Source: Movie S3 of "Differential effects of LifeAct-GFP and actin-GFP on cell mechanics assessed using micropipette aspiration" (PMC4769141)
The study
The authors label actin in living cells with either LifeAct-GFP (a 17-amino-acid F-actin-binding peptide) or actin-GFP, pull single cells into a glass micropipette by suction, and test whether either label affects cell mechanics and cell-surface behaviour.

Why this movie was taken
It is the fluorescence channel for one LifeAct-GFP-positive cell; a separate movie shows the same cell in brightfield. The text indicates an undifferentiated human mesenchymal stem cell, though the caption does not name the cell type. The cell was detached with trypsin and is in suspension. Green reports F-actin. Single panel, confocal, ×63 objective. The pipette (inner diameter 7–8 µm) is not fluorescent; judging from the frames, it lies to the right. Methods: step suction of 0.76 kPa applied at 0.38 kPa/s, images every 2 s over 3 min. No clock is visible in the frames checked, and the file's frame count does not match this interval, so exact timing is unsure. The caption gives a 10 µm scale bar, not visible in those frames.

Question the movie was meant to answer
How is F-actin distributed in the cell during suction into the pipette, and does this change over time?

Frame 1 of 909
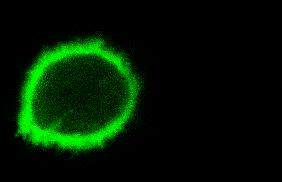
This cell, probably a mesenchymal stem cell, has lost its adhesions to trypsin and holds its rounded shape with an actin cortex, a crosslinked filament network tethered beneath the plasma membrane. In detached cells generally, myosin II keeps this network under tension while filaments turn over within tens of seconds, so it resists a quick pull elastically but flows under a sustained one. Suction will load one patch of this shell, testing whether the cortex stretches, thins, detaches from the membrane or rebuilds.

For now the cell appears undeformed: LifeAct-GFP traces a closed, slightly angular ring, with no projection extending toward the pipette. F-actin is concentrated in the cortex and no stress fibres cross the interior, as expected once focal adhesions are gone. The weak interior signal is probably unbound or G-actin-bound LifeAct, with perhaps a little F-actin in the faint patch inside the cortex on the side away from the pipette. The fuzzy outer edge suggests small folds or microvilli, a membrane reserve that aspiration could draw on. The cortex is already uneven, thinner and dimmer facing the pipette than at the far side, although blur and saturation exaggerate its thickness. Later thinning at the pipette must be judged against this starting asymmetry.

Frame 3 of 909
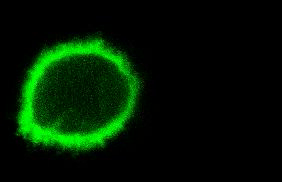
The cortex has not visibly responded: the LifeAct-GFP ring stays closed with the same angular outline, and no tongue of cortex extends toward the pipette. Either suction has not yet loaded this cell, or the load is still too small for the actomyosin shell to yield. The pipette-facing cortex remains the thinner, dimmer part, and its slight differences in brightness are no larger than the noise, so they give no evidence of stretching or filament loss.

The faint signal just inside the far-side cortex reappears in the same place, which makes it more likely to be a real structure, perhaps a small F-actin fold or cluster attached to the cortex, than random noise. The corner beside it and the ragged surface projections also persist, so the cell keeps these local irregularities over this short interval.

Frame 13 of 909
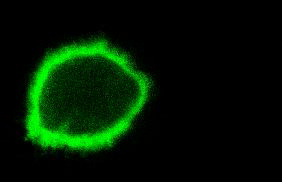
The suction has now probably loaded the cell. The whole cell shifts toward the pipette by about 1.4 µm, and its facing side changes from a rounded arc to a blunt cone that advances about 2 µm, with a flattened, slightly concave shoulder on one flank where the cortex bends against the pipette rim. Most of the advance is the cell being carried along, so only a small part is true stretch.

LifeAct-GFP still lines the cone without a gap, so cortex is drawn in as a continuous sheet. A sliver about 1 µm deep, with roughly half the cytosolic signal, already lies ahead of it on one side of the tip. It is close to the detection limit, but it is probably the first place where the membrane has lifted off its cortex and cytosol has begun to fill the gap. The cone itself is probably early, mostly elastic bending and stretching of the actomyosin shell, although a single step cannot separate that from flow. The front cortex is still thinner than the rear, but it was at the start, so local filament loss is not shown. The far-side corner and inner patch move with the cell and keep their form, so deformation is concentrated near the pipette.

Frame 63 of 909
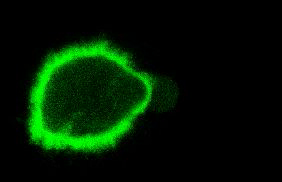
The plasma membrane has come away from the cortex at the suction site and formed a bleb. A rounded bulge emerges ahead of the cone, extends quickly at first and then more slowly, while widening, and gains about 3.5 µm in roughly 10 s.

LifeAct-GFP in the bulge is about as weak as in the cytoplasm, with no bright rim, so cytosol carrying unbound or G-actin-bound probe has probably filtered through the cortical mesh into a nearly F-actin-free compartment. The old cortex remains a continuous arc across the bleb's base and advances only slightly, part of it by whole-cell drift. This favours failure of membrane–cortex tethers, such as ERM proteins, over cortical rupture, although a gap outside this plane is possible. Human mesenchymal stem cells are known to detach at low suction, about 0.15 kPa (PMC4255193), well below the step stated for these experiments. The slowing probably reflects rising membrane tension or limited cytosol flow; no new cortex is evident. The rear cortex is largely unchanged, while the inner patch now extends a faint strand of unclear origin.

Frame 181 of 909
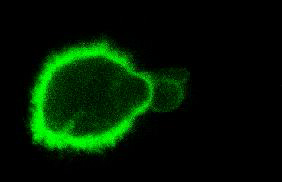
The bleb is building its own cortex, and a second bleb has now escaped beside it. The first bleb's tip creeps only slightly further while a faint LifeAct-GFP rim appears and sharpens along its edge, so F-actin is assembling beneath the bare membrane; aspirated human mesenchymal stem cells are known to rebuild cortex in their blebs in this way (PMC4255193). In blebs generally, ERM proteins, actin and then myosin II return, stiffening the membrane and halting expansion.

Late in the interval, a dimmer lobe without a clear rim emerges along one flank and quickly passes the first tip. The first bleb's rim persists as an arc between the two compartments. Probably the membrane has peeled off this weak new cortex, or off the adjoining shoulder of the old one, and cytosol has filled the gap; one optical plane cannot distinguish these.

The old cortex still spans the base without a gap, and its small advance roughly matches the drift of the whole cell. It has not visibly ruptured, but its front has begun to dim, losing about a sixth of its peak LifeAct-GFP signal while the cytoplasm stays steady. That fits gradual thinning or net filament disassembly where the membrane no longer covers it, although a small focus change could contribute. Extension into the pipette now comes mainly from repeated membrane detachment rather than cortical flow.

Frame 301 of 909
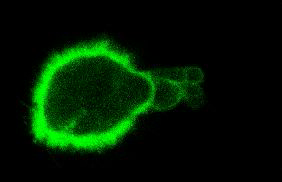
The cell keeps extending into the pipette by blebbing from its blebs, each new one starting at the tip of an older one. First, a small bleb bursts from the tip of the flank bleb, advances quickly and then almost stops while a LifeAct-GFP rim sharpens around it. Later, a dimmer bleb emerges from the tip of the first bleb and widens until it nearly draws level.

The older rims persist as partitions, so membrane probably peels off newly assembled, weakly tethered cortex while cytosol filters through; local tearing of these thin rims could look similar. Each arrest coincides with F-actin recovery, although confinement or membrane tension may contribute. The first bleb's rounded front tapers and its rim brightens unevenly, by about a third, perhaps through continued assembly, myosin II contraction or crowding by its neighbours.

The original cortex stays continuous and barely moves while the membrane advances beyond it, so it probably still carries part of the load. Its front nevertheless keeps dimming slowly, by about another tenth. The inner strand persists and brightens slightly, which supports a real structure, but nothing ties it to suction.

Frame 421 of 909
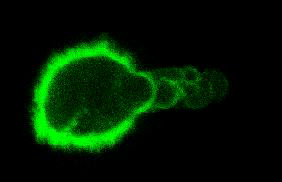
The cell adds another generation of bleb, again from the newest and most weakly lined membrane. The dim bleb ahead of the first one advances past its neighbour, widens and slows as a patchy LifeAct-GFP edge appears. A still dimmer bleb then emerges from its flank, extends quickly and nearly stops while rounding out. Its even, rimless signal suggests cytosol filling membrane that has little F-actin yet. Probably the freshest cortex has the fewest membrane tethers and so fails first under steady suction.

Behind this front, the cortex matures. The first bleb's rim brightens into a nearly closed ring around a smaller, rounder compartment, and the small flank bleb shrinks slightly. This fits myosin II contraction of rebuilt cortex, perhaps pushing cytosol forward, though compression by neighbouring blebs or movement out of the plane could look similar.

The original cortex remains continuous and its tip hardly advances, but its front goes on dimming until it is about as bright as the first bleb's rim. F-actin is therefore shifting from the old front to the new one, whether by turnover or by thinning. The inner strand keeps its place and brightens further, with no visible pulling toward the pipette.

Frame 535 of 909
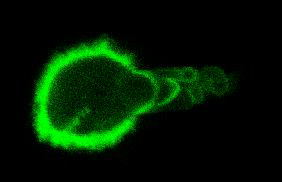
The cell continues to line its newest blebs with cortex, but net extension has slowed, to under 2 µm here against about 4 µm in the previous interval. The leading bleb gains a sharper LifeAct-GFP rim and nearly stops; a very dim bleb then escapes from its tip, advances briefly and stalls. The bleb behind it shrinks inside a clearer, curved rim, which fits actomyosin contraction of rebuilt cortex, although neighbouring blebs or movement out of plane could also reshape it.

The first bleb's nearly closed rim opens into a bright crescent, and a dim space appears along one flank. Membrane has probably peeled sideways from this mature cortex, letting cytosol pass around it, so failure is not confined to the freshest membrane.

The original cortex still spans the base and barely advances, but the decline of its foremost arc is now plain: its peak signal is about half that when the first bleb filled, and it is clearly dimmer than the crescent. The rear stays bright and the cytoplasm is no dimmer, so bleaching is unlikely, and local F-actin loss or stretching is the better explanation. The inner strand lengthens slightly and its far end is clearer, without evident pulling toward the pipette.

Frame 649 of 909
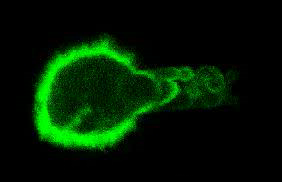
The cell's front F-actin is passing from its original cortex to cortex built in the first bleb. The foremost part of the old arc, about 4 µm inside the pipette, goes on fading gradually but can still be traced, while the crescent brightens to about twice its signal and its limbs become nearly continuous with the side cortex. The space between the two narrows as the old arc creeps forward. A focus shift is less likely because the neighbouring crescent stays sharp. Slow fading suggests thinning or net filament disassembly rather than a sudden tear; old cortex is likewise reported to be degraded as new cortex forms in *Dictyostelium* blebs (PMC12699424). The crescent has probably taken over as the load-bearing front, so rebuilt bleb cortex becomes part of the cell's shell.

Farther in, the cell mostly widens rather than lengthens. A dim, rimless lobe escapes early beside the leading bleb and then spreads along that flank, and late in the interval a still fainter extension begins at its front. The leading bleb's rim curls into a clearer ring inside, probably contracting as membrane peels away around it. The rear cortex is unchanged and the inner strand brightens further, so most actin remodelling remains local to the suction site.

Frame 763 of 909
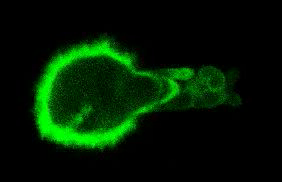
The cell has nearly stopped extending and is mostly consolidating the blebs already inside the pipette. A small, dim bleb grows early at the front of the flank lobe, then stalls with little further gain. The lobe behind it, rimless before, acquires a faint LifeAct-GFP edge, so new cortex is probably tethering membrane that had peeled free. Near the crescent, the small flank bleb loses the last of its hollow appearance and becomes a brighter, compact body. This fits actomyosin contraction expelling cytosol and concentrating F-actin, although collapse or tilting out of plane could look similar.

The crescent holds its position and brightens slightly, supporting its role as the load-bearing front. The original arc behind it remains faintly traceable across the base and its decline has almost levelled off, so it has thinned or lost F-actin without clearly tearing. It lies only about 2 to 3 µm behind the crescent, roughly half their earlier separation. The rear cortex keeps its form and the inner strand brightens gradually, so suction still provokes no obvious cell-wide actin reorganisation.

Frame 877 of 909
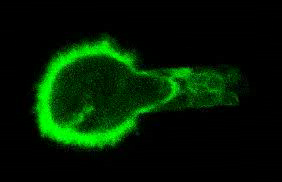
The cell ends its pause and blebs again. After about a minute with almost no gain in length, membrane detaches once more at the front, roughly 165 s into the record. Brightfield of the same cell shows a rounded bleb swelling from the dim lobe beside the pipette wall and adding about 2 µm. LifeAct-GFP in it is far below the cytosolic level, with only a faint haze by the end, so this membrane has little or no cortex. Cytosol may reach it slowly through the partitions behind it, or the bleb may lie mostly outside the fluorescence plane. The long pause was therefore not a final balance between suction and the rebuilt cortex.

The other small front bleb, dim and rimless when it escaped, instead gains a LifeAct-GFP edge that is clearest at its tip by the end, so F-actin assembles on membrane whose advance has stalled. Behind these, the round leading bleb loses its clear ring shape, leaving thin F-actin partitions as blebs pack against one another and the glass, although a slight focus shift could also reshape them. The compact flank body keeps brightening.

The crescent holds its position as the main F-actin front, and the original arc is now barely separable from it, through continued loss or merging. The rear cortex shows no lasting change, while the inner strand brightens further.

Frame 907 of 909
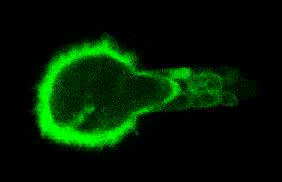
The cell is still extending when the record ends. The newest bleb advances about another micrometre in 6 s and its haze strengthens to a little over a third of the cytosolic LifeAct-GFP level, so cytosol is probably filling it. It has no rim of its own, so its membrane still lacks visible F-actin, and the load and the cell's resistance are not yet balanced. The older small front bleb beside it does not advance; it changes from an angular tip to a rounder, perhaps slightly shorter one with a thin LifeAct-GFP rim, which fits new cortex gaining tension, though a small focus change could do the same.

Behind them, the mesh resolves into rounded compartments bounded by thin F-actin walls, so the leading bleb's loss of its ring was probably a focus effect or a temporary distortion. The crescent keeps its place and the flank body stays compact.

The rear cortex is unchanged. Over the movie, F-actin is remodelled mainly at the suction site, through repeated membrane detachment and cortex rebuilding. The exception is the inner strand, whose far end has become about three times brighter while the cytoplasm around it gained less than half, so some actin also accumulates away from the pipette, for reasons this movie does not show.

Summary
This detached cell resists suction with an F-actin cortex tethered to its plasma membrane. The file repeats each image for about ten frames, giving 92 images; at the stated 2 s interval they span about 3 min, so one frame is 0.2 s and events are timed to about 2 s. The cortex starts as a closed ring (frame 1), then is drawn into a cone, with a first sliver of lifted membrane ahead of it (frame 13, ~4 s). By frame 63 (~14 s) a bleb with little F-actin has filled, while the old cortex still spans its base. A LifeAct-GFP rim forms in the bleb by frame 181 (~36 s). New blebs then escape from older ones, leaving F-actin partitions (frames 301–535, ~60–108 s). Meanwhile the original front arc fades steadily and the first bleb's rebuilt rim becomes a bright crescent (frame 649, ~130 s). Length stays nearly constant from about 100 to 165 s, then a new, almost F-actin-free bleb adds about 3.5 µm and is still growing at the end (frames 877–907, ~176–182 s).

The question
F-actin is mostly cortical, and its distribution changes markedly at the suction site. Frame 1 shows a closed ring, already weaker toward the pipette; frame 63 shows a bleb without a rim ahead of intact cortex; frame 421 shows rims inside the pipette, the first as bright as the fading original arc; frames 649 and 907 show the crescent replacing that arc. The rear cortex stays strong throughout. The movie answers clearly for the visible pattern, but only partly for amounts: the brightest cortex is near the display ceiling, one plane is imaged, and LifeAct does not separate filament movement from new assembly. With one cell and no unaspirated control, it cannot show that suction alone caused every change, or whether the label affects mechanics. A second LifeAct-GFP cell (Movie S4) also builds nested rims. An actin-GFP cell (Movie S7) extends as a single bleb, but its diffuse signal could hide thin rims.

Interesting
First, the cell's front cortex is replaced. The original arc fades from about 15 s onward, to under half its peak signal, while the crescent roughly triples (frames 117–907) and the gap between them closes from about 5 to 2 µm. The cytoplasm does not dim, so bleaching is unlikely. In Movie S4, older fronts also fade as newer rims brighten. Load may pass to bleb-built cortex, allowing the old arc to disassemble. I am fairly sure of the replacement, unsure of its cause. Photobleaching the arc and crescent separately, with fast z-stacks, would separate turnover, merging and tearing.

Second, blebs arise from blebs and leave F-actin partitions (frames 301–649), and blebbing resumes after a minute's pause (frames 830–907). Young cortex may lack enough membrane tethers. The sequence is clear, the mechanism probable. A membrane dye with labelled ezrin would test whether membrane peels off; constitutively active ezrin should reduce re-blebbing.

Third, the inner strand grows slowly from the faint patch of frame 1, its far end becoming about three times brighter by frame 907. It could be a growing bundle, a cortical fold, or a structure drifting into focus; I am unsure. Z-stacks with a membrane marker, in aspirated and unaspirated cells, would distinguish these.

